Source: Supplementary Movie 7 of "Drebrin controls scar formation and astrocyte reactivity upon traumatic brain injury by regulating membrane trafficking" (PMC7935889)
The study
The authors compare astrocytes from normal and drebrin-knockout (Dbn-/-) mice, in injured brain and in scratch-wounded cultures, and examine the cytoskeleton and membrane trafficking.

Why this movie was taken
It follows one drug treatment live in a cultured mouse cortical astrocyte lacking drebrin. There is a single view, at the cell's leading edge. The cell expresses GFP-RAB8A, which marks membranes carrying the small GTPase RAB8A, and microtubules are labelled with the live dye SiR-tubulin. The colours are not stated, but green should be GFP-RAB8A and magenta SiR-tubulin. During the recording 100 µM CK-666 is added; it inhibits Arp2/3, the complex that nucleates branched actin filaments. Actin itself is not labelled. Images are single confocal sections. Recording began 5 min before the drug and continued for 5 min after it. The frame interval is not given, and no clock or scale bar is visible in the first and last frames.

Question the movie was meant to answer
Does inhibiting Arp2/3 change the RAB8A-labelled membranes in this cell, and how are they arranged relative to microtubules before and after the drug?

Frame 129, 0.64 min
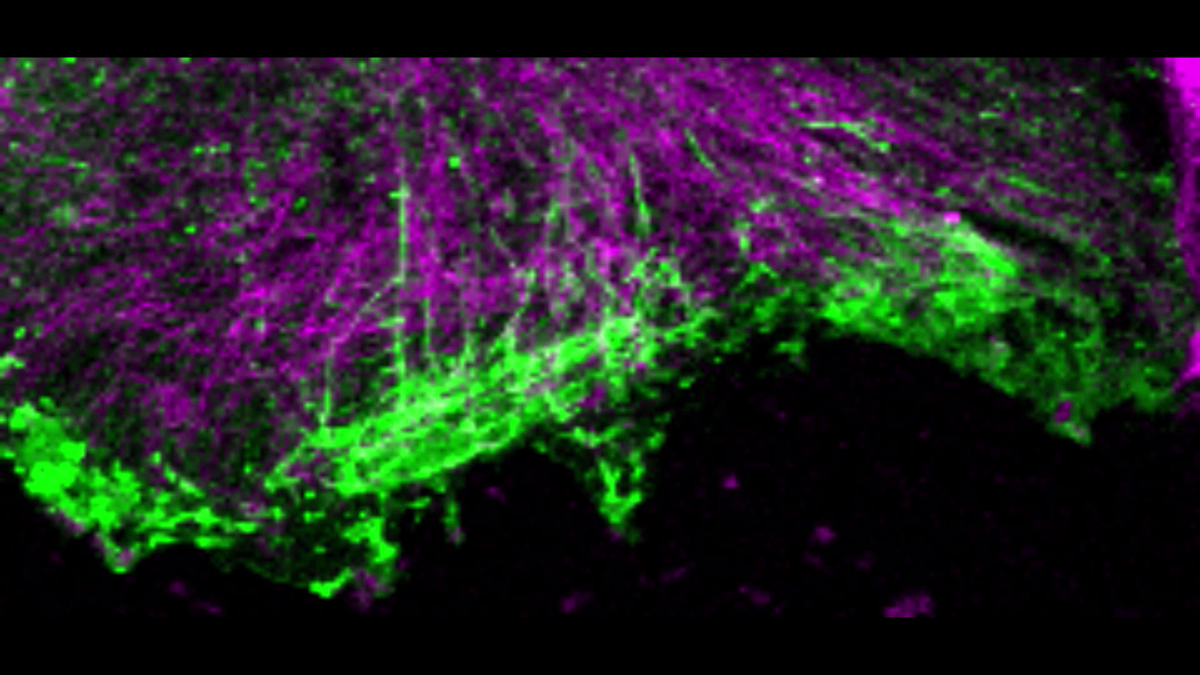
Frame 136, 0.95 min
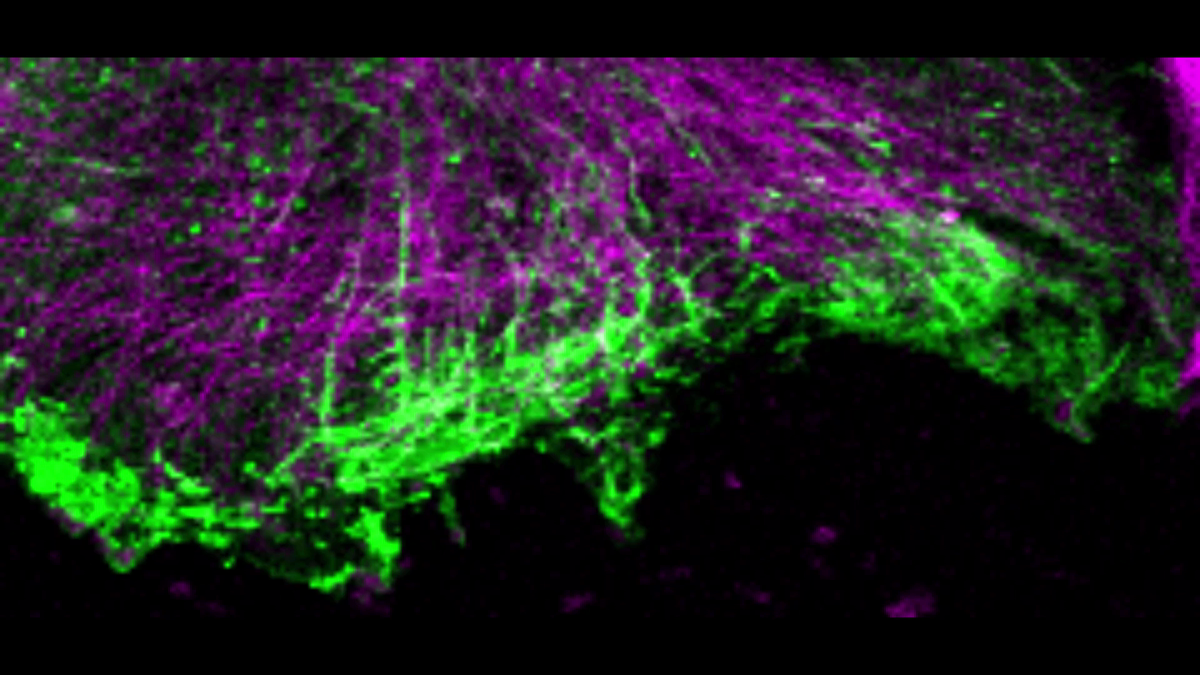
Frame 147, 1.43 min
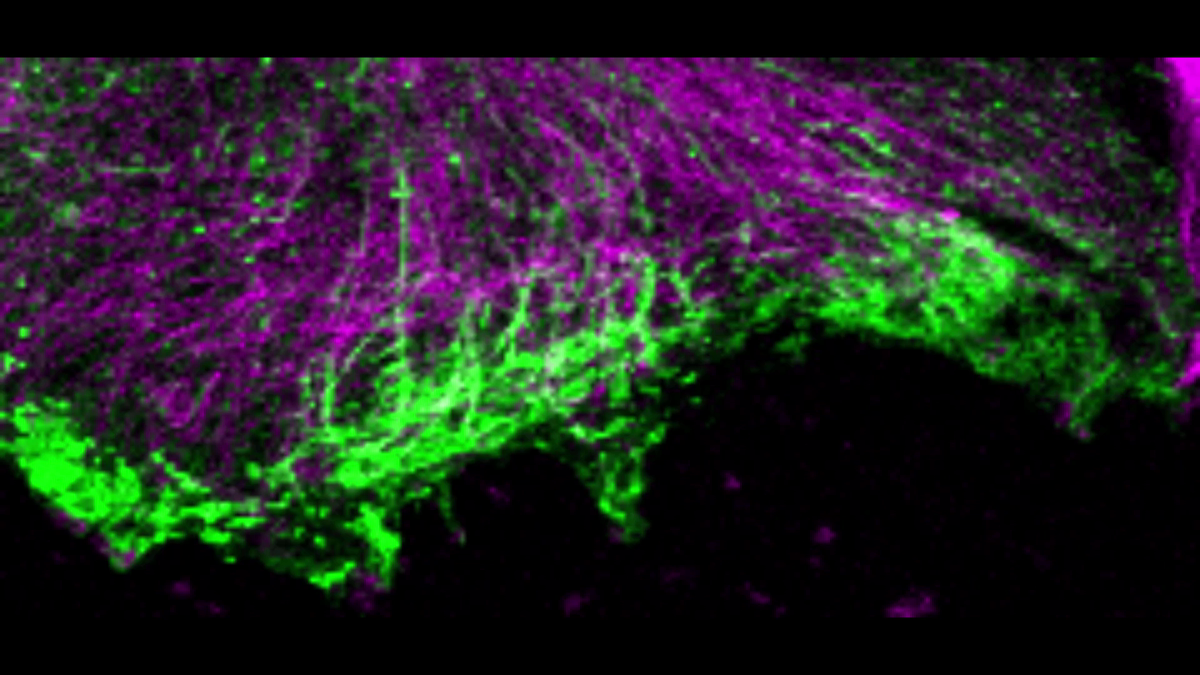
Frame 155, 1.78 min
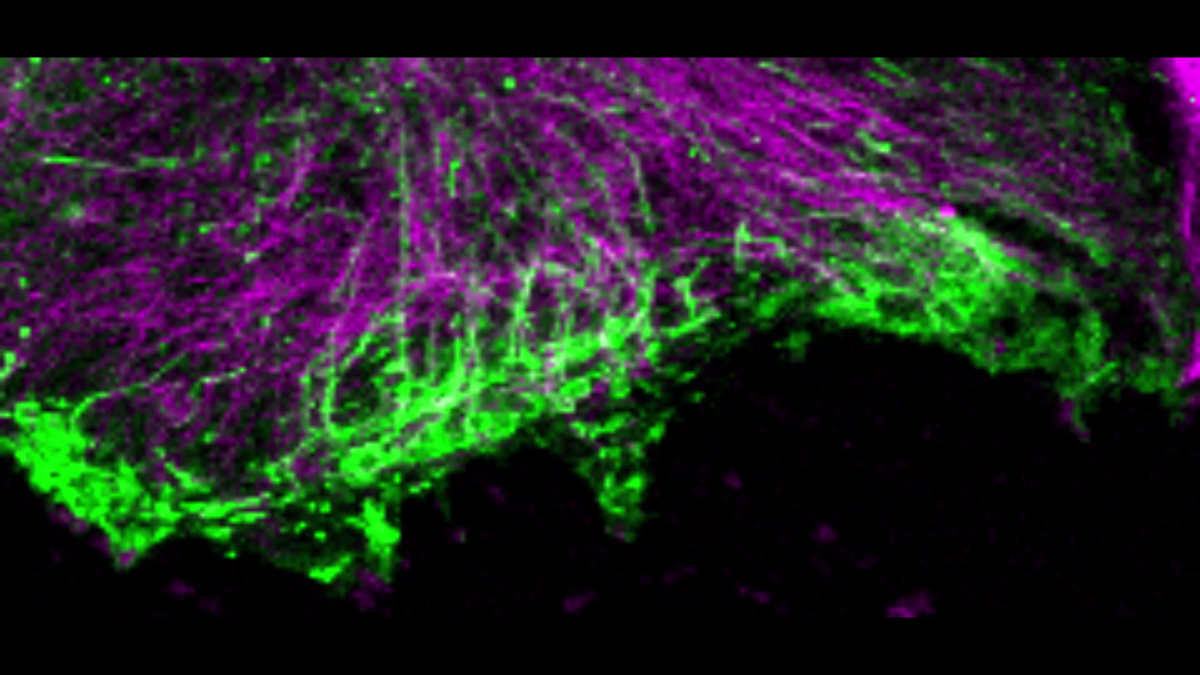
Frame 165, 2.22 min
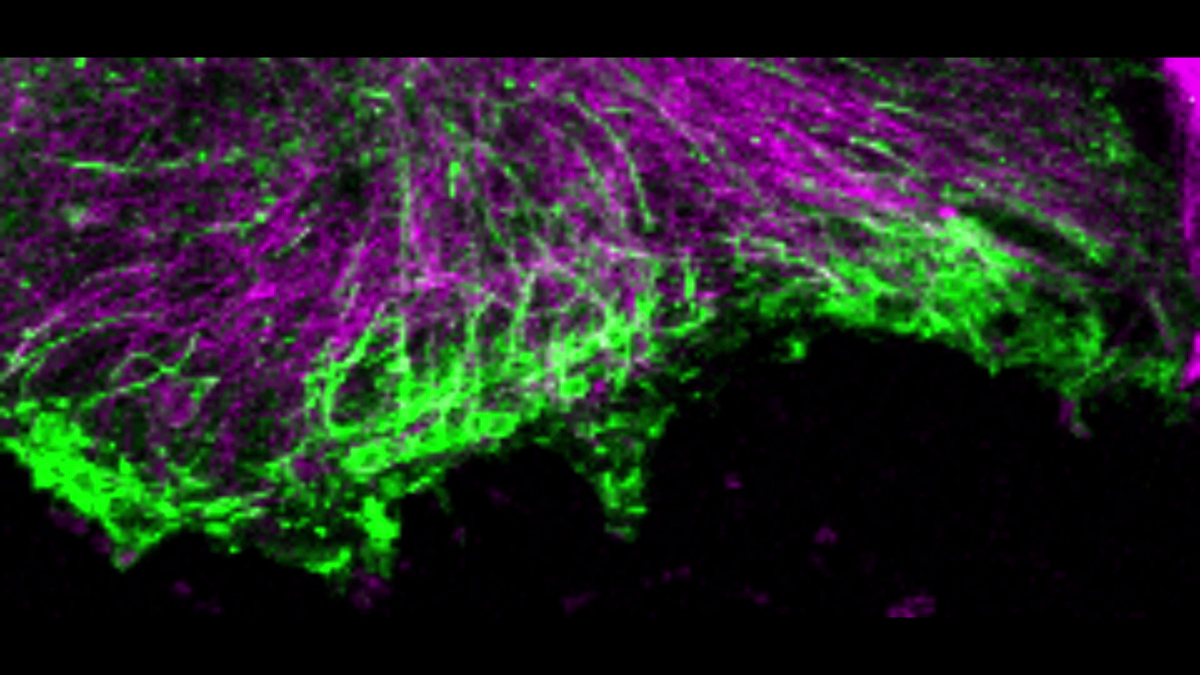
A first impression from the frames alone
CK-666 is followed by long RAB8A tubules in a drebrin-deficient cell. Frames: five minutes of baseline show a compact mass, puncta and only short, brief rods. The first image after the drug shows long, thin RAB8A profiles running from the mass along microtubules, and the phenotype lasts to the end. Established: on other endosomes, losing branched actin favours tubulation because motors keep pulling while scission is impaired. Inference: without drebrin, Arp2/3 actin still restrains these membranes, so the two restraints may be partly independent. The onset falls inside the cut, within about a minute by the label times, which is fast enough to suggest direct control of membrane shape. This is the effect the movie was designed to test, so its value lies in speed and extent more than surprise.

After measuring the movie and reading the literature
Blocking branched actin lets RAB8A membranes form tubules
In the one drebrin-lacking astrocyte filmed, membranes piled up at the cell edge appear as long thin tubes in the first image after an inhibitor of branched actin is added, and more tubes keep forming; the authors report this result themselves.

What cannot be tested comes first: the movie has no vehicle or CK-689, actin label, wild-type arm or z-stack, and the moment of drug addition is cut out. It shows one cell.

What is seen. The observation holds in this cell. At a fixed strict threshold, long RAB8A tubules are present in 14 of 14 post-drug images (209-697 px summed extent) and essentially absent from 14 of 14 pre-drug images (14-68 px). Weaker settings blur this: at threshold 8 the ranges overlap, and at the loosest setting the number of line-like objects is unchanged. The change is in long, bright, continuous profiles.

Is it an artefact? At the cut the field shifts, debris dims and the green black level falls. A 2-px blur would hide tubules, and faint ones could be lost in pre-drug haze; those of full contrast would be found. By eye, a region without tubules at frames 132-147 gains them from 155 onward in unbroken recording, and strict ridge extent keeps rising. A plane change at the cut does not explain that, though it may enlarge the first jump.

Microtubules. By eye the tubules follow the array. My measurements are less generous: tubulin on tubules is within 7% of that beside them, and the angular match, though better than shifted controls in 14 of 14 post-drug images, is also better in 13 of 14 pre-drug images.

Timing. 'Within about a minute' cannot be supported. The label counts the title card as real time, and microtubule texture allows a gap of up to 2-3 min. The argument from speed to direct control falls.

Other movies. The one other CK-666 cell gains tubules by eye; the one SMIFH2 cell does not. My count on that movie failed its positive control and did not show a lasting CK-666 rise. EGF-treated Dbn-/- cells can make tubules, so drebrin loss is not an absolute block.

Meaning. CK-666 probably causes the tubules (about 80%), leaning on the paper's counts of 9 CK-666 and 8 SMIFH2 cells. Release from Arp2/3 actin with motor pulling and reduced fission is plausible but untested (about 50%). The reader's two independent restraints misplace drebrin, which promotes tubules; the rescue fits drebrin opposing Arp2/3.

Source and literature. Results and Fig. 4D report this effect in this cell. Arp2/3 depletion elongates WASH structures on endosomes elsewhere, and CK-666 clears endosomal actin by 30 s. A tension drop also gives Rab8 tubules, so a vehicle arm matters. Only a by-eye hint of staggered recruitment goes unreported. Overall: real in this cell, expected, already published.

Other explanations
1. Focus or plane shift at the cut reveals existing tubules. For: field jump, dimmer debris, lower haze, 2-px blur hides tubules. Against: microtubule sharpness constant; tubules newly appear at 155-223 where none were at 132-147 (by eye). About 8% as the whole explanation; it may well enlarge the first jump.
2. Display or black-level change. For: green 5th percentile 24 to 2; threshold-dependent detection. Against: full-amplitude tubules are detected in pre-drug haze, and extent keeps rising afterwards. About 2%.
3. Medium addition, mechanical or osmotic tension change. For: no vehicle arm; PMC5358338 reports Rab8/GRAF1 tubules and vacuoles within minutes of tension loss. Against: SMIFH2 did not raise tubule counts in the paper (n=8). About 8%.
4. CK-666 acting off target. For: a microfilament-independent effect in another setting (PMC11625328, abstract only). Against: cytochalasin D raises tubules in the paper (n=16). Included within the 80%, about 5%.

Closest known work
Nearest: PMC7935889 (opened), the source paper: same cell, same result, same conclusion; nothing of substance is left as new. Its text does not describe staggered later recruitment at a second edge site.
PMC3380866 (opened, passages): Arp2/3 depletion gives elongated WASH structures on endosomes, earlier attributed to tubulation; chronic depletion, other membranes, and whether they are true tubules was questioned.
PMC9274145 (opened, passages): 150 uM CK-666 clears endosomal actin and ARP3, imaged at 30 s, in coronin-depleted COS-7; late endosomes, not RAB8A.
PMC8047104 (opened, passages; review): dynein extends tubules, branched actin pushes on membrane.
PMC5358338 (opened, passages): Rab8/GRAF1 tubules after tension drop.
PMC8113518 (abstract only): JRAB/MICAL-L2 with active Rab8A makes tubular recycling endosomes.

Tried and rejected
Ridge counting on Movie 4 failed its positive control: cytochalasin D tubules plain by eye were not detected as a rise (1799 to 1522); SMIFH2 rose 1486 to 1760 between frames 1 and 2; CK-666 rose 1090 to 1607 and ended at 1164. Not used for or against.
Loose ridge settings do not separate before from after (threshold 8; object number at loosest setting).
Green-tubulin pixel correlation rises from about -0.13 to at most 0.13, but the haze change affects it. 
Angle to microtubules is below control before the drug too (13 of 14 images), so it does not show drug-specific alignment.
Green power-spectrum ratio fell (about 1.1 to 0.6) as structure changed; not usable as a focus measure.
Onset time cannot be recovered from the file.

